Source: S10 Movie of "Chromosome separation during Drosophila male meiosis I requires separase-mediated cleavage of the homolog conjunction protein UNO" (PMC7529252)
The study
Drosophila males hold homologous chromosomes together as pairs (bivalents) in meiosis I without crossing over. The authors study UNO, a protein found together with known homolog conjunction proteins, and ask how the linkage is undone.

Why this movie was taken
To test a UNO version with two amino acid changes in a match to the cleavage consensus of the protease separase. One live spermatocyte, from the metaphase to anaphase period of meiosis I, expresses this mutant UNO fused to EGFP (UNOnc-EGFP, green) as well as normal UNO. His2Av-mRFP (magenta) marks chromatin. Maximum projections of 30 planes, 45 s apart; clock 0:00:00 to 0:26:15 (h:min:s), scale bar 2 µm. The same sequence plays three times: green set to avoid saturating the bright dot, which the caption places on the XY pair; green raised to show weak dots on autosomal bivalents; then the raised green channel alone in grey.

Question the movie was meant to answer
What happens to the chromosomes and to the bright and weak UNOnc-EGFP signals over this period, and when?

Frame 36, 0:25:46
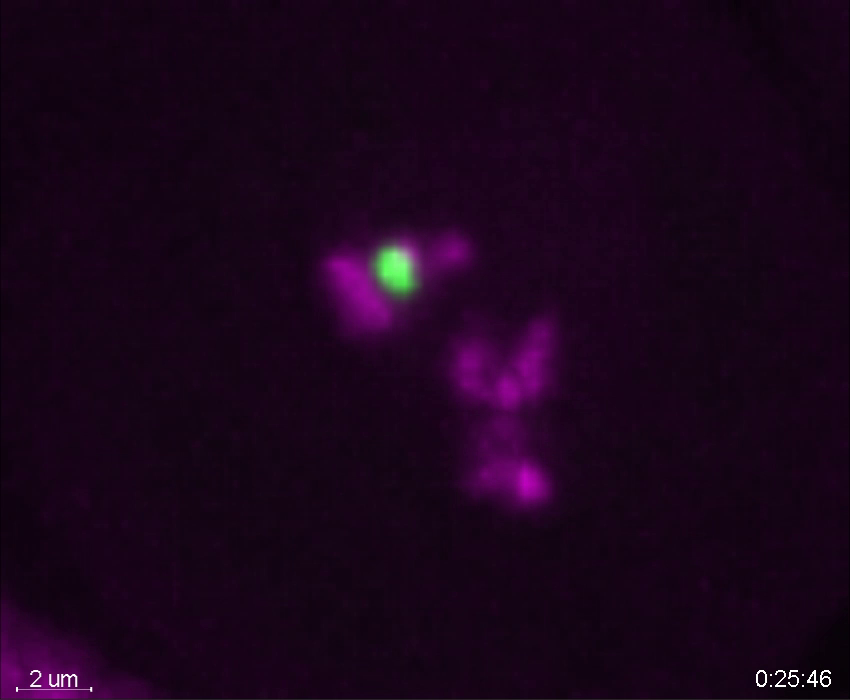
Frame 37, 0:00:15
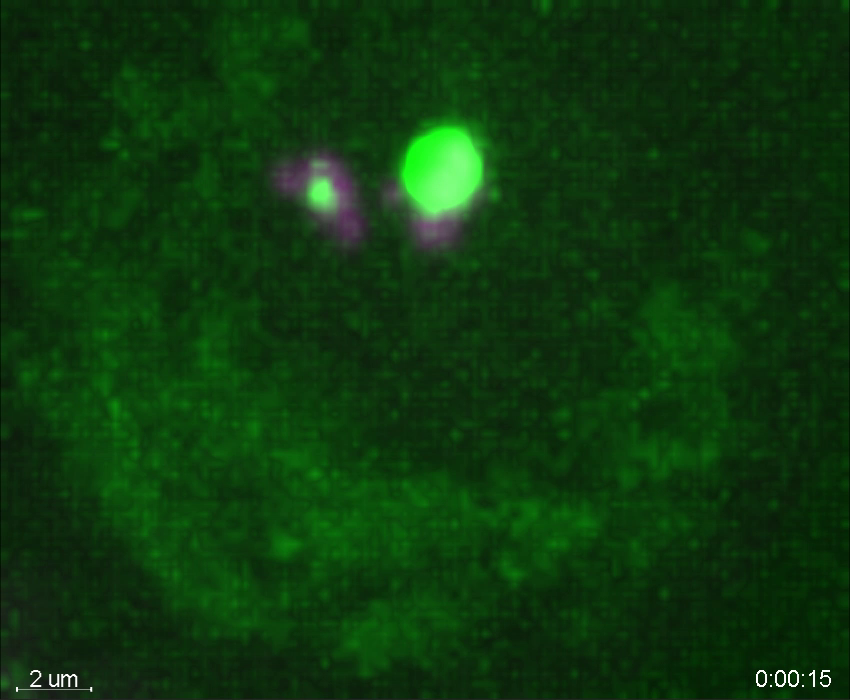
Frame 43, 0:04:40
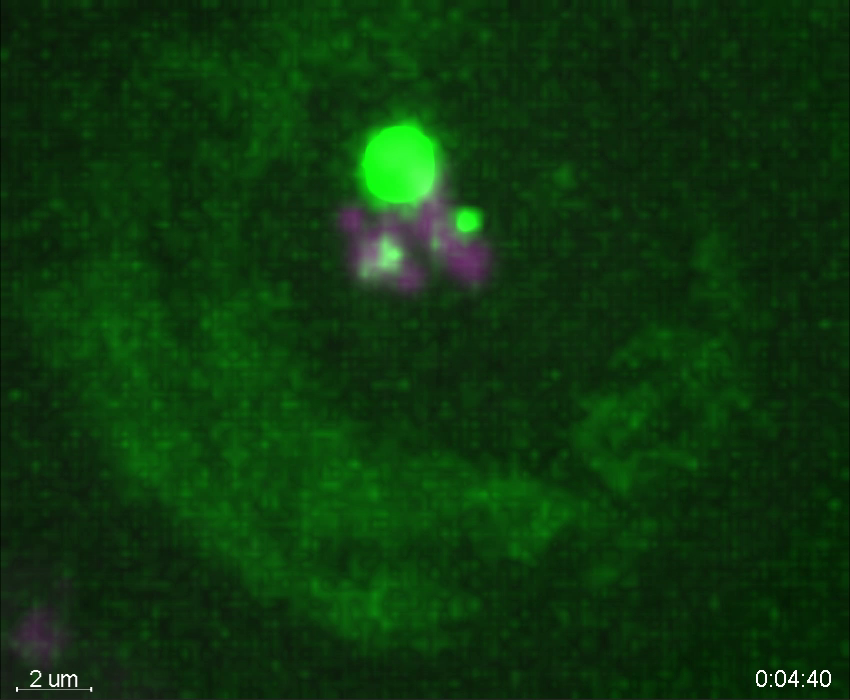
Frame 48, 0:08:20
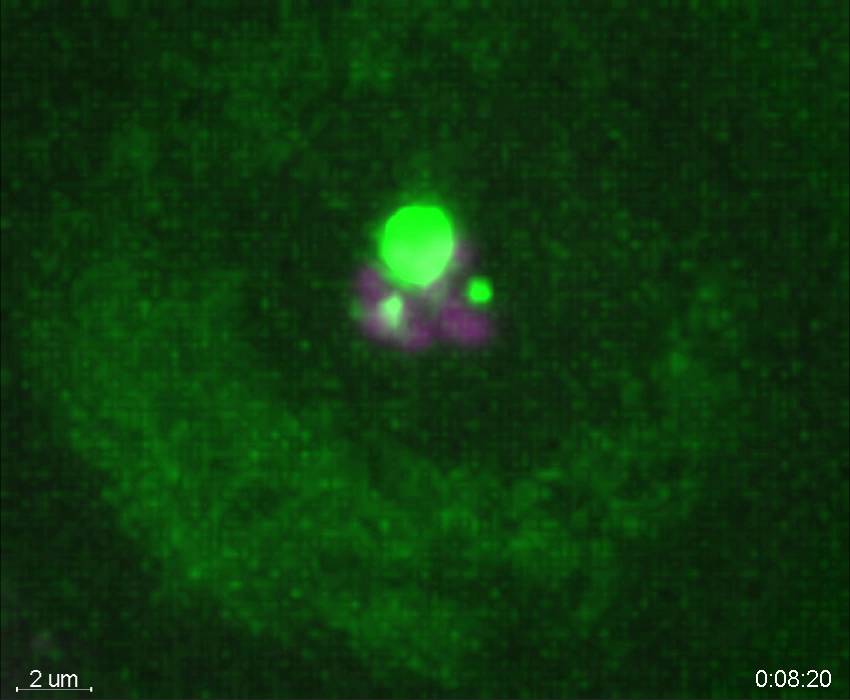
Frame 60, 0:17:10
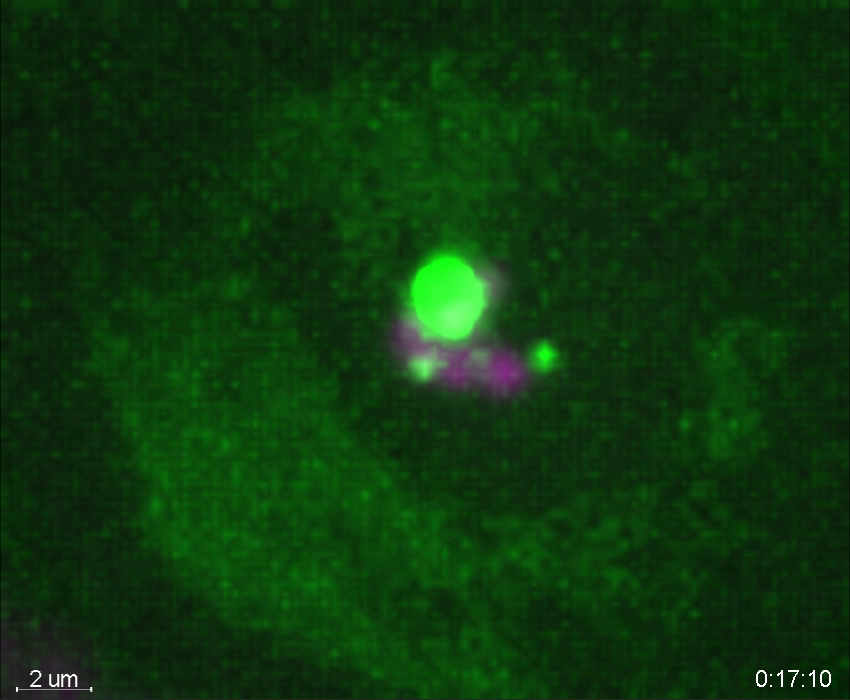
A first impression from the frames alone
The XY conjunction focus stays whole through anaphase although normal UNO is also present. Seen: the chromatin group breaks up by about 0:22:05 and spreads, yet the XY UNOnc-EGFP focus stays single, compact and bright to 0:26:15, with chromatin on both sides. Established, as cited in the notes: conjunction proteins normally leave at anaphase I, and the study's normal UNO-EGFP film loses the focus within one 45 s step. Inference: the altered separase-consensus site blocks removal dominantly. Mixed complexes may stay connected through their uncut subunits, which would make the XY body a multivalent network rather than a set of independent links.

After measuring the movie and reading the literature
Uncuttable linker keeps X and Y chromosomes joined
In a dividing fly sperm-precursor cell, an uncuttable version of the linker protein UNO stays as one bright body between what appear to be the X and Y chromosomes while others separate, even though normal UNO is also made; the paper reports this itself.

Fly males join homologs with a protein glue rather than crossovers. The question was whether the glue body on the XY pair survives anaphase when uncuttable UNO is mixed with normal UNO, and whether that shows the body is a network. The second part cannot be tested here: normal UNO is unlabelled and no movie varies its share.

The observation holds. In the least saturated repeat there is one green focus in 36 of 36 frames, and its summed signal falls about 11% with no drop when chromosomes part near 0:22. Chromatin remains beside it to the end, though calling it X and Y is inference. The focus persists in 5 of 5 uncleaved movies, one cell each: this one, S7, S8, S9 and the separase-depleted S6. It is lost in 1 of 1 cleavable control: in S4, also with normal UNO, the peak goes 246, 172, 12 in successive steps. Two details need correcting. Normal UNO leaves over several minutes in the paper's plots. And the focus changes: its axis ratio rises from 1.10 to 1.23 here, it becomes bilobed in S9, and summed signals vary in the other movies, including a 27% decline in S9.

The best explanation is that uncut UNO keeps X and Y joined, dominantly. This is the paper's own conclusion: it predicts dominance, and in 20 cells with normal UNO it reports consistent XY failure and a lasting dot. Fig 7E is drawn from this movie. Autosomes do part, so the block is specific to XY.

The network idea is also in print, in part with a different logic. The source paper mentions oligomeric assemblies, but suggests that cutting one subunit may be enough to break them, to explain why autosomes part. The 2022 paper PMC9767379 shows UNO and MNM multimerize, proposes a multivalent glue and reports a TEV test: cutting releases homologs, but with normal UNO present bivalents stay joined and UNO-TEV lingers on XY. Many independent uncut links remain a live alternative for the present cell.

What may be unreported is shape. In S9 the XY body stretches into two joined lobes and later rounds up. That is 1 of 5 movies with a clear return. Lengthening in S9 begins in metaphase, S7 and S8 have high ratios at other times too, and projection can mimic stretching, so I lowered this to a weak lead.

Verdict: real, already in the source paper, cause well supported, network untested here and developed in a later paper. Low interest as a finding.

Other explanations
1. Overexpression or the EGFP tag holds the focus. Against: the authors chose UNO-EGFP and UNOnc-EGFP insertions with equal EGFP levels; S4 with the same driver loses its focus. For: levels cannot be compared between these display-scaled movies. About 3%.
2. The cell has not activated separase. Against: autosomes part here and in S9. About 2%.
3. Display artefact. Against: the least saturated repeat gives the same result and the same kind of measure detects loss in S4. Under 1%.
4. Many independent uncut links, no network. Not excluded by any movie; the paper says autosomal dots hold far less AHC protein than XY dots. About 30% as the full account of dominance; it can act together with a network.
5. X and Y part later with the focus on one. Not seen up to 0:26:15, but this movie ends early. S9, followed to 1:21, has the focus with one small separate nucleus, against it in 1 of 1 longer uno+ cell. S7 and S8 were not scored for X and Y positions.

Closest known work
PMC7529252 (source; opened): same finding in the same cells, same dominance prediction. Nothing in the persistence itself is left as new.
PMC9767379 (opened), nearest other paper: proposes SUM (SNM-UNO-MNM) as a multimerized, multivalent DNA-binding assembly. Its TEV-site UNO test shows cutting releases conjunction; in uno-/+ cells with TEV bivalents do not part early and UNO-TEV-EGFP stays weakly on XY until anaphase I, read as consistent with multimers. FRAP shows no dynamic exchange. Differs: it mixes cut UNO-TEV with uncut wild type, not UNOnc with UNO, and is not an anaphase shape study in the parts read. Left as new: at most a quantified shape change of the XY body.
PMC7529219 (passages read): UNO cleavage is required for segregation.
PMC4847790 (abstract opening only): separase needed for homolog separation in male meiosis.
PMC9612826 (searched for UNOnc): only a construct-name match.

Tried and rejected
Saturation or threshold artefact: rejected. Bleaching step or focus loss in the main movie: none. Splitting of the focus in the main movie: none, only mild elongation. The first shape script stopped with a division error after S9 and was rerun with a relative threshold. Claim that all uncleaved movies show transient XY stretching at anaphase: dropped, because high axis ratios also occur outside anaphase. Search for another UNOnc mixed-background study: none beyond the same group's papers. Reviewer file s023: nothing on this point.

